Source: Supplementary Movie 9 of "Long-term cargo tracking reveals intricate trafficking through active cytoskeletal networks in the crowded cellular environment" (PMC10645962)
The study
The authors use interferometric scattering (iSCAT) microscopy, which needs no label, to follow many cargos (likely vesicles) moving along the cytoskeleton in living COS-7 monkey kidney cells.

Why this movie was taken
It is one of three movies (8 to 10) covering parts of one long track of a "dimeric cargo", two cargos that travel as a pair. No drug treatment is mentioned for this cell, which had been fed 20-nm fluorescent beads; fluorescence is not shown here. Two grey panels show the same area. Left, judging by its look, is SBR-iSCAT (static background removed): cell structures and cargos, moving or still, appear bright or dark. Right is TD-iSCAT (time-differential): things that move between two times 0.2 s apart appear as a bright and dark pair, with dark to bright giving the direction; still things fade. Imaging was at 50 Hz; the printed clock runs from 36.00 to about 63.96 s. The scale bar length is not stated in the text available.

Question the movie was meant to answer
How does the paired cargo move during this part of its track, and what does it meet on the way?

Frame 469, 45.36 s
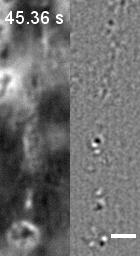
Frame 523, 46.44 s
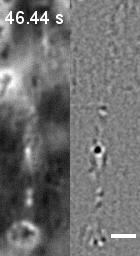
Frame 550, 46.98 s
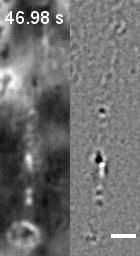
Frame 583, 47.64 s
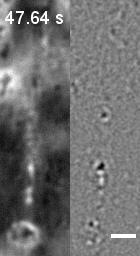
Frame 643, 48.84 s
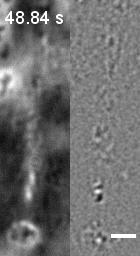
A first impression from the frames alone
The opposing cargo seems to be born from the elongated body, which loses its bright edge as the cargo leaves. Seen: until about 45.2 s the body is a stationary, loop-like structure with one bright side. Its diffuse streak then condenses into a bright spot, shortens from behind, and runs toward the ring, and the bright side is no longer present where it lay. No separate cargo is seen arriving at the body first. Inference: this could be a carrier or tubule pulled out of a larger organelle by motors, a cargo parked along its side that starts moving, or the whole organelle being drawn out and compacted. The notes describe the running cargo but do not settle where it came from. Known: motors can pull tubules and carriers from endosomes and ER.

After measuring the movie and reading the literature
The oncoming cargo was parked, not newly born
In one event in one cell, the particle that seems to bud from an elongated structure before meeting the cargo pair had already been sitting there as a bright spot for well over half a minute, so it most likely restarted after a long pause.

First, what could not be tested. No membrane label exists for this event, so whether the cargo was ever part of the body is open. The contrast budget suggested by the first reader was run and cannot decide: the cargo's own signal nearly doubles and halves during its run. There is one event in one cell.

The question was whether the cargo that meets the pair head-on is made from the elongated body at the moment it leaves. It is not made then.

The visible change is real. A bright streak on the left of the body starts to run at about 45.2 s, shortens from 15-20 to 11-13 px, and takes the bright left edge with it. It runs at about 0.5 um/s.

But the object was there long before. Movie 8 shows the same area from 0 s and matches this movie exactly where they overlap. A search for the brightest spot, with no memory of the previous position, finds the same object in every sample: 342 of 342 from 8.6 to 36 s, then 113 of 113 and 150 of 150 in the two movies to 45 s, then 40 of 40 into the run. It never jumps more than 2 px, and the joined kymograph shows one line. At 20-37 s it was more compact than just before leaving. This meets the first reader's own condition for refutation.

Some measurements cut against a simple parked cargo. At 37-39 s the spot steps left, two limbs appear, and about a fifth of its signal is lost. It then stretches before it runs. It could have slid off a structure beneath it, stretched, or separated then from something larger. A body with a dark centre is visible at 0-4 s, which favours sliding, but this is inference. The right side of the body shows no large loss afterwards, although that region varies too much to prove it unchanged.

A second faint object starts moving 0.6 s later, 1.5 um behind. One coincidence, with unequal movements, is weak evidence for a link.

The paper reports the head-on meeting (Fig. 4b), and in what I read does not mention the oncoming cargo's earlier pause. Pauses followed by runs are well described (PMC12937800), and pauses beside structures are shown in this paper for dimers. The best account is an ordinary restart after a long pause, about 75% likely; the birth at 45 s should be dropped.

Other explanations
1. Newly pulled out of the body at about 45 s. FOR: streak stretches to 20 px and then shortens; left edge lost. AGAINST: same spot tracked for over 36 s before; no neck seen. About 4%.
2. Separated earlier, at 37-39 s, from a larger bright object, leaving the right limb and loop. FOR: two limbs appear, signal sum falls by about a fifth, TD burst at 37.2-37.9 s, left box rises 69 to 86 while right falls 65 to 57. AGAINST: a body with a dark centre is already visible at 0-4 s in Movie 8, so the loop may only be uncovered; compact spot and streak form one continuous track. About 15%; membrane label needed.
3. Parked elongated organelle that stretches and compacts as a whole, without leaving a parent. Fits the length changes; not excluded. About 5%.
4. Drift, splice or display artefact. Controls flat, movies register. About 1%.
Contrast budget (the first reader's test) was run and is indecisive: disk sum 5000, then 9000, then 4500 in the same run, so contrast is not conserved.

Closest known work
Nearest opened: PMC12937800 (passages read): cargos alternate directed runs with long pauses, up to 80% of travel time, attributed to barriers, tethers or motor competition. Same behaviour; differs in using labelled cargos and many tracks. Nothing general is left as new here, only the origin of this one oncoming cargo.
PMC10645962 (source, passages and figures): pauses and restarts described for dimers, not for this cargo.
PMC4021352 (abstract and opening read): motors shape tubular carriers; relevant to rival 1.
Search abstracts only: PMC5412567 (endosomal tubule fission at ER contacts), PMC7873188 (vesicles pausing at microtubule ends), PMC6013701 (rod-shaped mitochondria shorten in retrograde runs; resembles the shortening of the streak, but the organelle here is unlabelled).

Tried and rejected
My first draft said the streak hardly changes length; a width measure without the 8-px window contradicts that, and it is withdrawn. 'Body unchanged' is narrowed, because the boxes vary over time as much as the change tested. Contrast budget: indecisive. Forward ridge tracking locked onto the pair at 0-10 s and was not used there. Arrival at about 6.5 s: an upward TD signal exists, but arrival and relaxation after the pair left could not be told apart.

